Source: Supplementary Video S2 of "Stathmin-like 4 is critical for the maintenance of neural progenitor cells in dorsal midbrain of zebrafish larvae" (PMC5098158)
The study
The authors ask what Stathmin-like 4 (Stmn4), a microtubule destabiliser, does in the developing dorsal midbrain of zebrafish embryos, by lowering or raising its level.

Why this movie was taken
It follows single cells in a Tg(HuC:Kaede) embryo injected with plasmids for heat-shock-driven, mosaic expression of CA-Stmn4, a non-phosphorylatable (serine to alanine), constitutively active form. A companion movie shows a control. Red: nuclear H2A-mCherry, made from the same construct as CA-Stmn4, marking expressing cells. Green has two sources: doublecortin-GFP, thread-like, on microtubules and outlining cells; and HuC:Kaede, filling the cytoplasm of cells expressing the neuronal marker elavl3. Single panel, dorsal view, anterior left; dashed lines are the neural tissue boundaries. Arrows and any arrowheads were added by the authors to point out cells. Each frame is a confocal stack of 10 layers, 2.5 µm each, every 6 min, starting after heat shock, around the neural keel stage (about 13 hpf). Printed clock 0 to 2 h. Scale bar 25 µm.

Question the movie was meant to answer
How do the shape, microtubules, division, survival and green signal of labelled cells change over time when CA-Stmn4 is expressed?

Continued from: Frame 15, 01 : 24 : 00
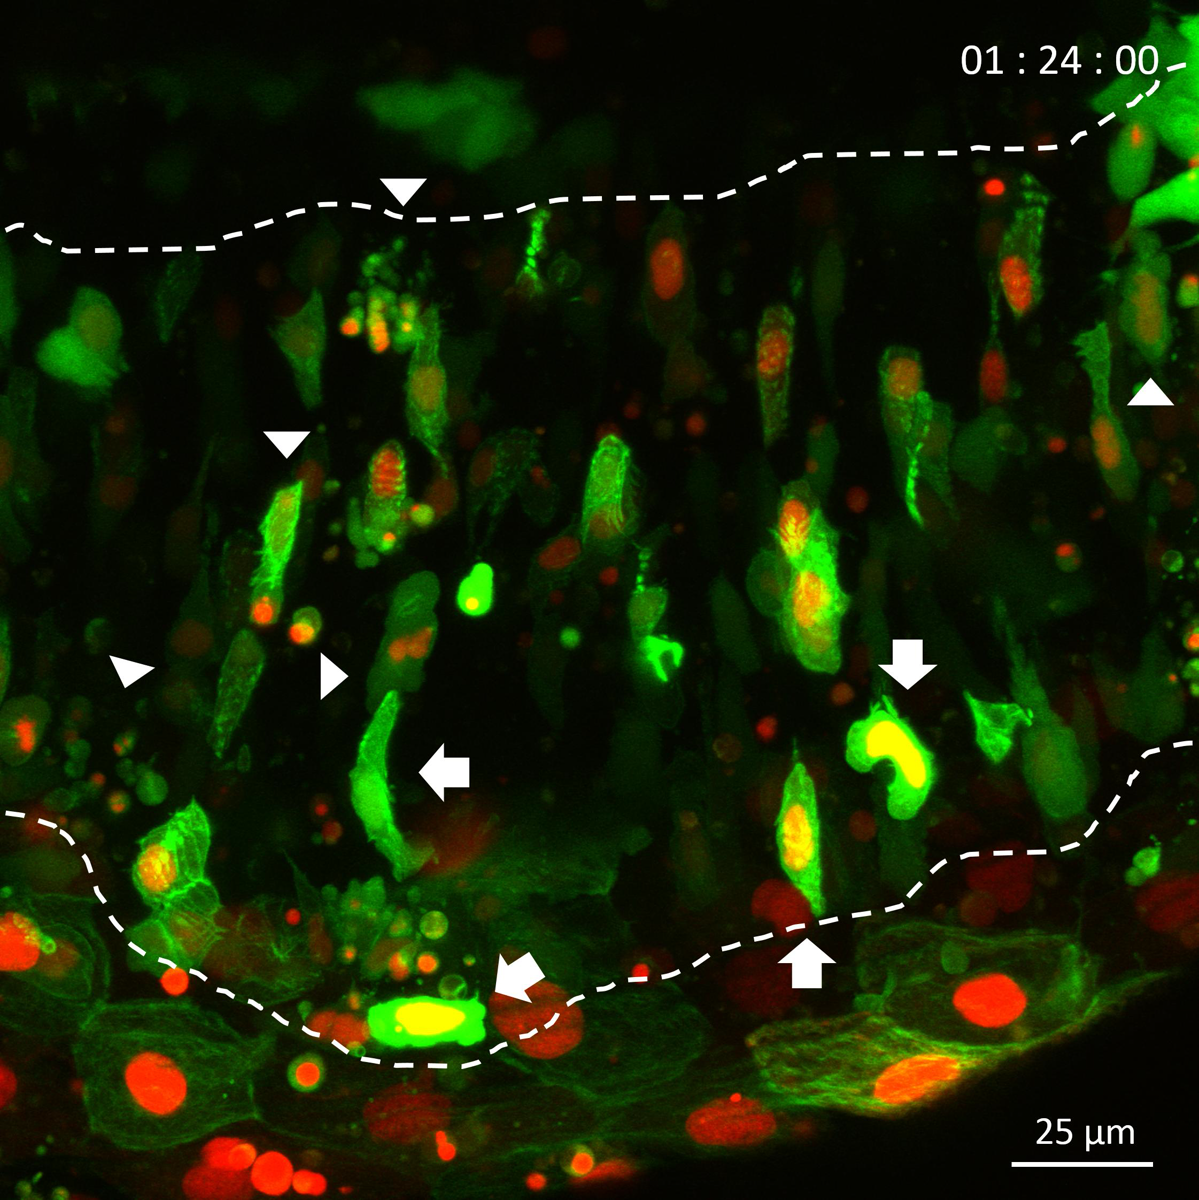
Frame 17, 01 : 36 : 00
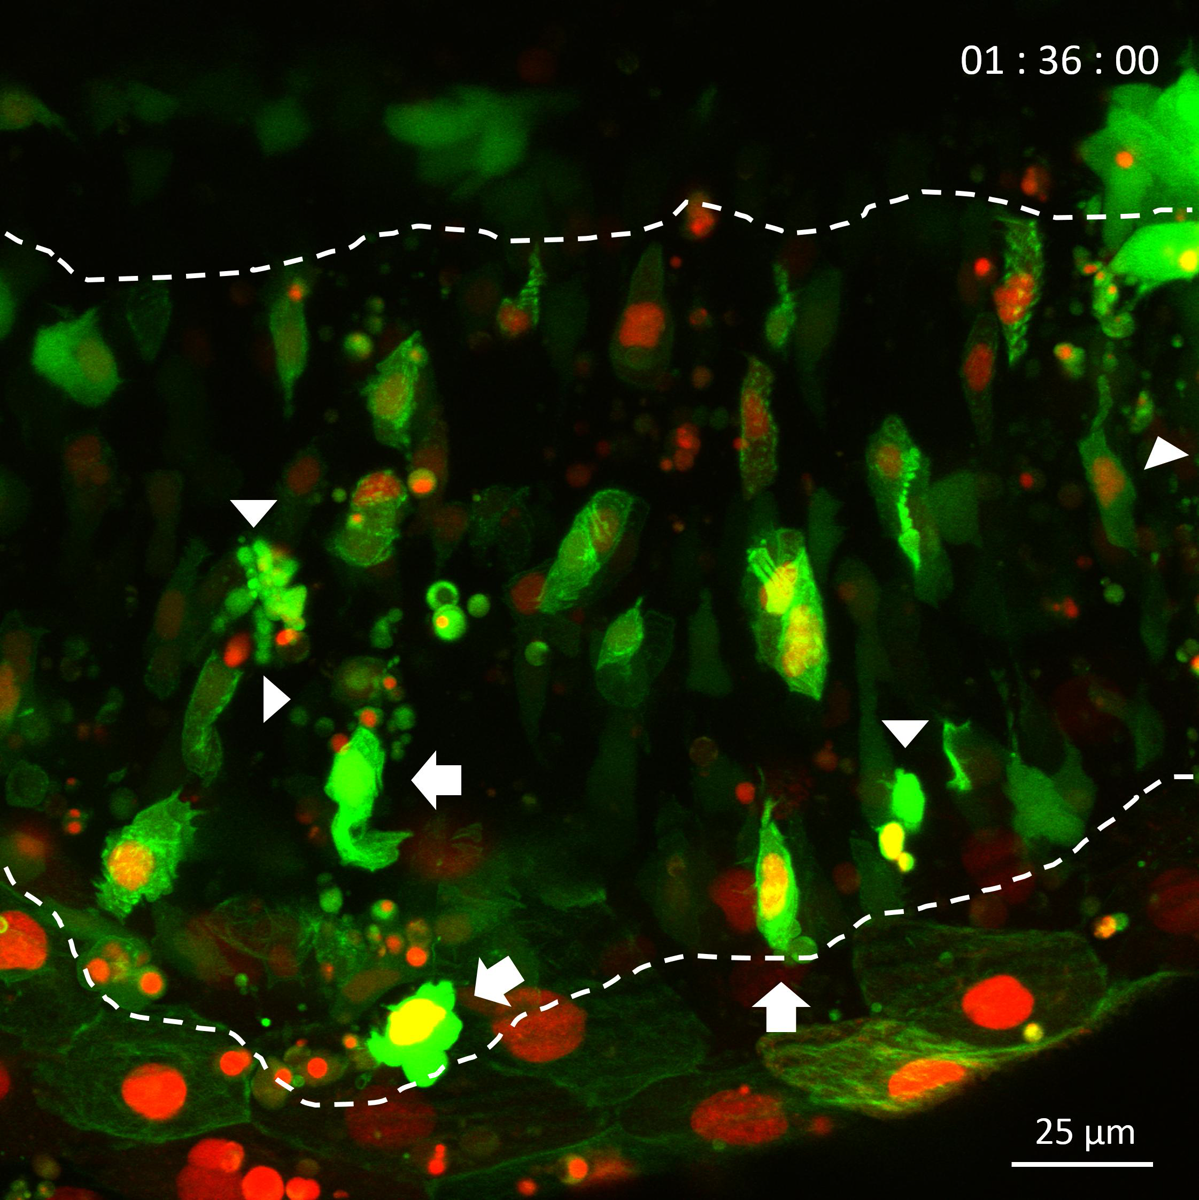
Cells with strong, cell-filling green signal are now dying too. The second arrowed cell shrinks into a knobbly ball with compact chromatin by 90 min and splits into separate bodies by 96, fitting apoptosis, so its C-shaped nucleus was probably early degeneration. HuC:Kaede onset may precede death in a cell forced out of the progenitor state, but shrinkage could also concentrate its green signal.

The first arrowhead's elongated body shortens, then becomes vesicles by 96 min, so that cell dies only now. The cell with lobed chromatin also fragments by 90 min, favouring apoptotic blebbing, although failed mitosis could have triggered it. A cell near the upper boundary follows.

The first arrowed cell rounds and bulges but keeps a whole nucleus; its slender neighbour swells above a hooked tail. The spindle-shaped arrowed cell barely changes. Large flat expressers outside the neural tissue keep filamentous microtubules and smooth nuclei, suggesting that neural progenitors are more sensitive, though transgene dose may differ.

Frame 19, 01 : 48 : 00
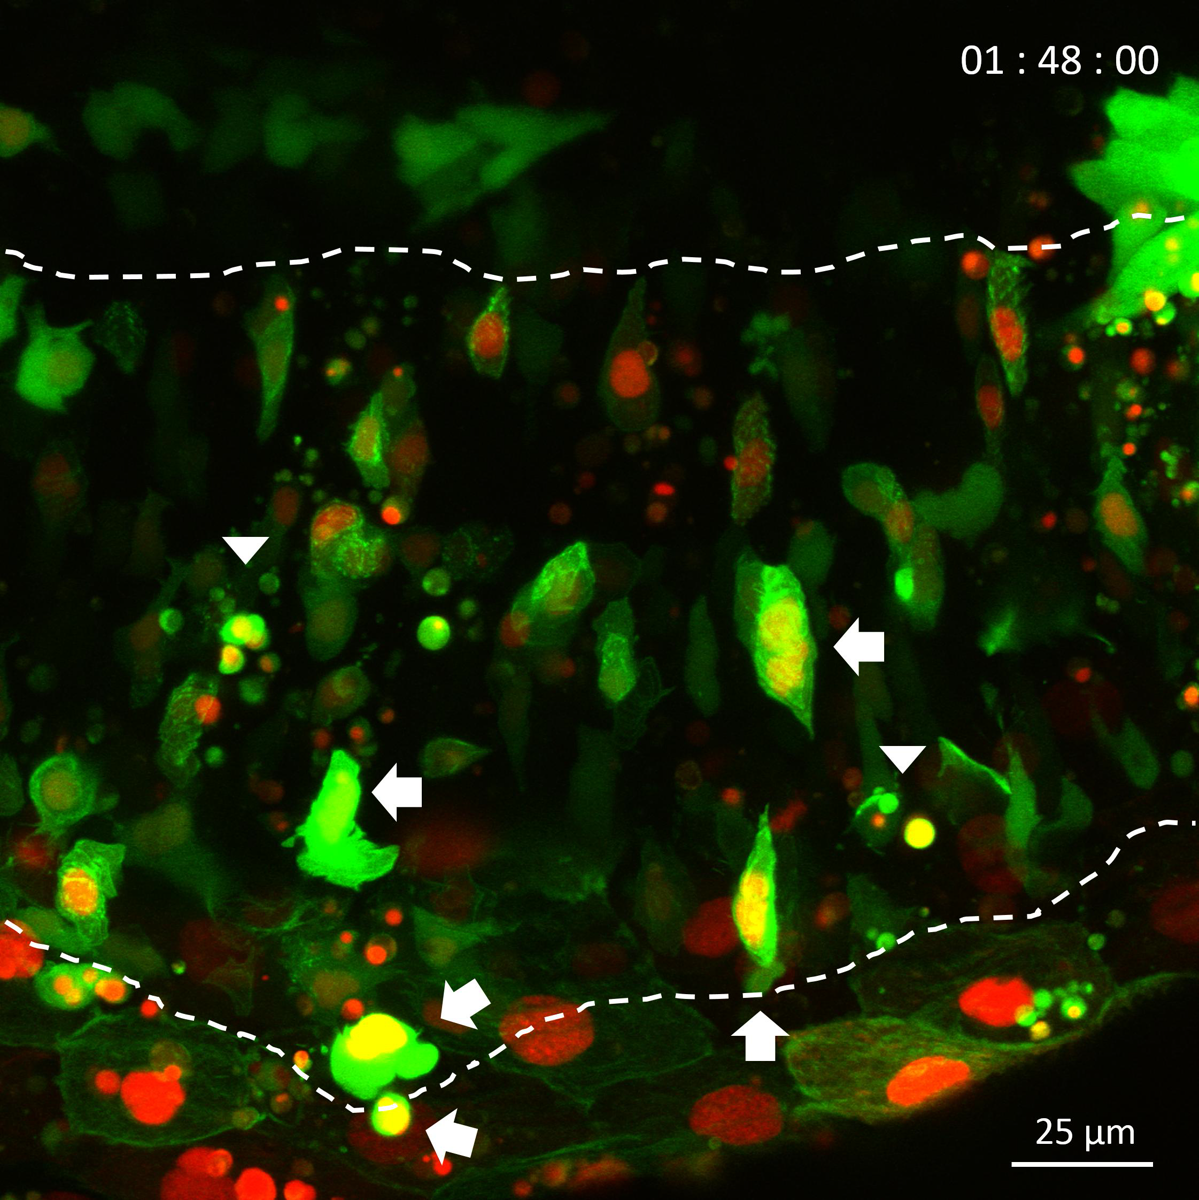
The dying cells now disperse into debris while more expressers reach the bright, cell-filling green state. The dying cell at the right-hand arrowhead breaks from a few bodies into scattered vesicles by 102 min, and by 108 only one bright sphere and small remnants are clear.

The first arrowed cell, which kept one nucleus for so long, retracts on thin spikes at 102 min and then balls up with smooth blebs. A separate rounded body carrying both signals lies beside it at 108, probably an apoptotic body, although I cannot see it pinch off.

The newly arrowed mid-keel body is a stack of shortened progenitors: separate labelled nuclei have overlapped here since the first minutes, so its two nuclear regions are better explained by neighbours than by failed cytokinesis. The finger-like microtubule bundles at its midline-facing end shorten by 102 min and are gone at 108 as green signal spreads over both nuclei. Fine threads remain along its edges, so the arrays thin or rearrange rather than collapse completely. HuC:Kaede onset, freed doublecortin-GFP or one cell sliding over another could each add to the brightness. The spindle-shaped cell still holds its form.

Outside the neural tissue, vesicles gather against flat cells' nuclei, and one nucleus looks indented. These cells may be engulfing debris, as the zebrafish embryo's surface epithelium does [PMC13522565], or debris may simply overlie them.

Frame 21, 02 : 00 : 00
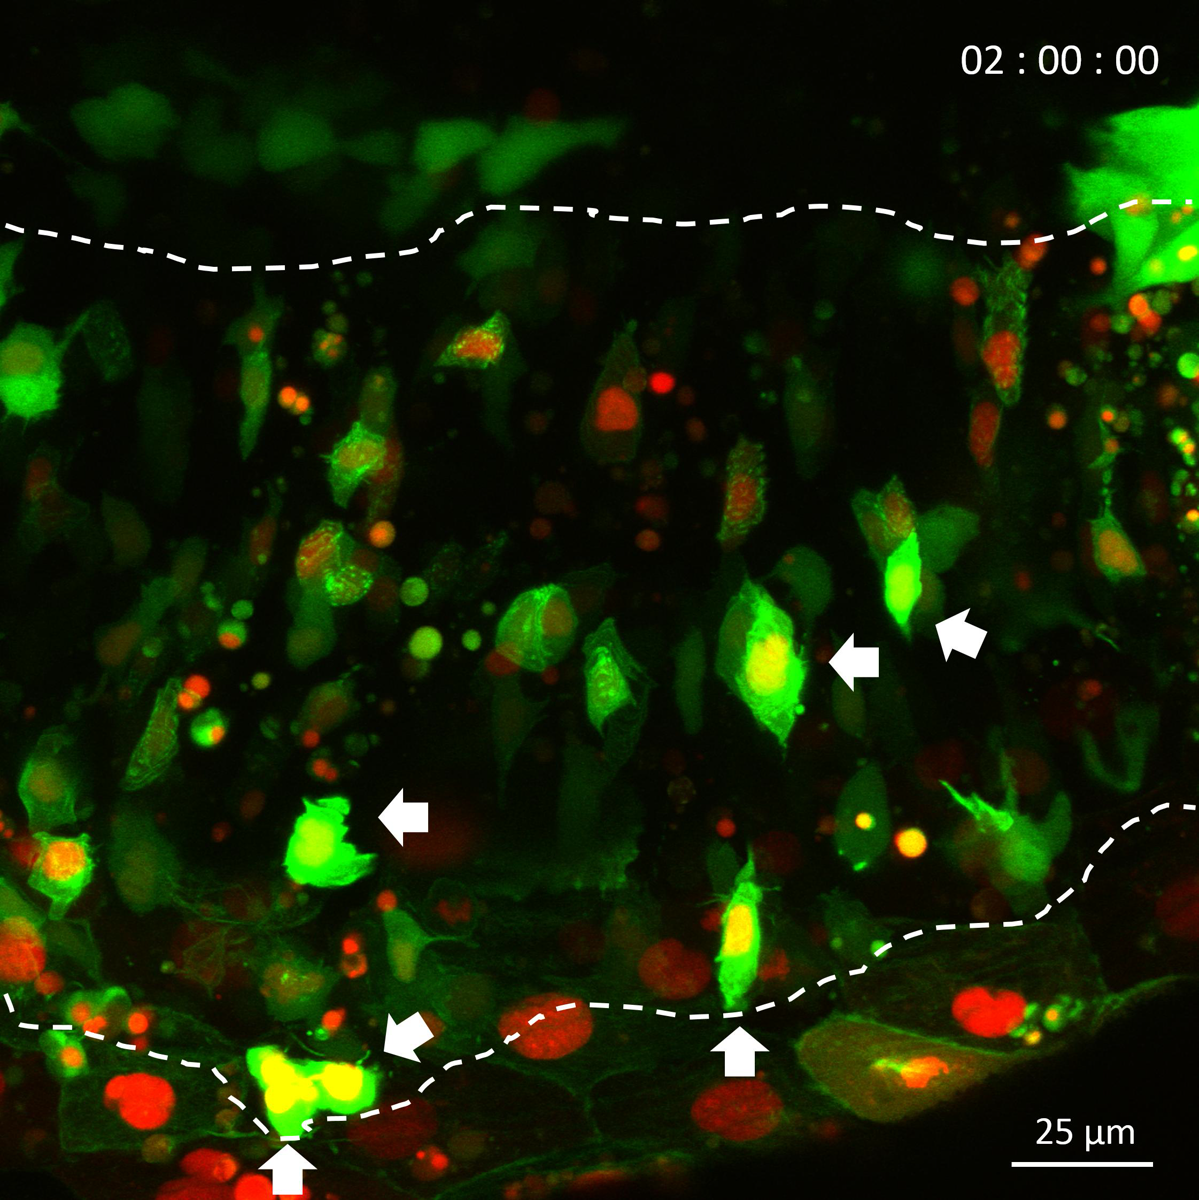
Bright, cell-filling expressers keep shortening, and the longest-followed one now breaks up its chromatin. The first arrowed cell had one nucleus at 108 min with a rounded body beside it. By 114 min three rounded chromatin masses crowd one blebbed, bright body, and by 120 min they are spread apart, with a thin strand linking two of them. Nuclear fragmentation on the way to apoptosis fits best. The rounded body could be one of its pieces or an adjoining cell, as the two now touch.

In the keel, the fan-footed arrowed cell shortens from about 25 to 17 µm but keeps a whole nucleus, and the spindle-shaped cell finally becomes jagged. The newly arrowed cell brightens from one spot to its whole body within 12 min. HuC:Kaede may contribute, but a cell moving into the imaged layers or compacting could explain such speed. The mid-keel stack now shows one bright nucleus beside a dimmer neighbour.

Outside the neural tissue a flat cell shows again that CA-Stmn4 need not block mitotic entry. It loses its filamentous microtubule network by 114 min, and its chromatin condenses beside a doublecortin-GFP array that fans out like a spindle. No separation is seen by 120 min, so completion is unknown, and lower dose may explain its tolerance.

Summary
Neural-keel progenitors probably rely on lengthwise microtubules for their slender shape and rebuild them into spindles to divide. Stathmins promote microtubule disassembly, and CA-Stmn4 cannot be switched off by phosphorylation. At 0 min most expressers are tapered, with doublecortin-GFP threads and smooth nuclei. Change is staggered. The first arrowed basal cell fills with green signal within 6 min, its midline-directed process fragments by 48–54 min, and its chromatin breaks into several masses by 114–120 min. From about 36–54 min other expressers fray, shorten or round up, and several gain cell-filling signal, possibly HuC:Kaede. Apoptosis-like fragmentation spreads from 66 min; compact H2A-mCherry bodies rise from about 9 in view at the start to about 45–50 at 96–114 min. Division continues in some cells: a cell near the boundary, probably outside the neural tissue, separates its chromosomes at 24–36 min, and two keel cells probably divide at about 60–66 min. Another keel cell rounds up at 78 min and fragments by 90. At 120 min other arrowed cells are bright and mostly compact, while some expressers retain microtubules.

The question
Largely answered for shape and survival. Shape loss is clear: slender at 0 min, many shortened or ragged by 96–120 min. Death is well supported by fragmenting cells at 84–108 min. In the companion control, most labelled progenitors stay slender for 2 h and compact nuclear bodies stay at seven or fewer, which supports an effect of CA-Stmn4; this is one embryo per condition, with drift between frames. Rising green signal is clear in several cells, but its source is not, because HuC:Kaede and doublecortin-GFP share a channel. A control cell is filled with green from the first frame and is about 50 µm long at both 0 and 120 min, so this signal alone neither marks a CA-Stmn4 response nor predicts collapse. Microtubule loss is visible in some cells while arrays persist in others. Division is partly answered: mitotic entry and chromosome separation are possible, with no uniform arrest, but one mitotic-looking cell dies, two mitoses have no visible outcome, and too few divisions are seen to judge their rate.

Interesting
First, thread-like signal becomes diffuse as cells brighten (second arrowed cell, 54–78 min), although saturation may hide remaining threads. Doublecortin exchanges rapidly on microtubules, and faster still when they are depolymerised [PMC5507856], so disassembly may free doublecortin-GFP into the cytoplasm and mimic HuC:Kaede onset. Plausible, though release alone need not raise total brightness. Repeating without HuC:Kaede, or staining for endogenous elavl3, would test it.

Second, death may follow failed mitosis in some cells. One progenitor becomes a sphere with grainy chromatin at 78 min, shows a lobed chromatin band at 84 and fragments by 90, and a non-phosphorylatable stathmin disturbs spindles in cultured cells [PMC4605623]. Yet the arrowed cells that broke up did so without visible mitosis, so there may be two routes. Low to moderate confidence. Imaging every minute with a spindle marker and a live caspase sensor would order the events.

Third, flat cells outside the neural tissue collect vesicles beside indented nuclei (108–120 min). Zebrafish surface epithelium does engulf apoptotic cells [PMC13522565], but here debris may merely overlie them. Low to moderate confidence. Membrane and acidification reporters with finer z-sections would distinguish these, and unlabelled flat cells would show whether uptake needs the transgene.

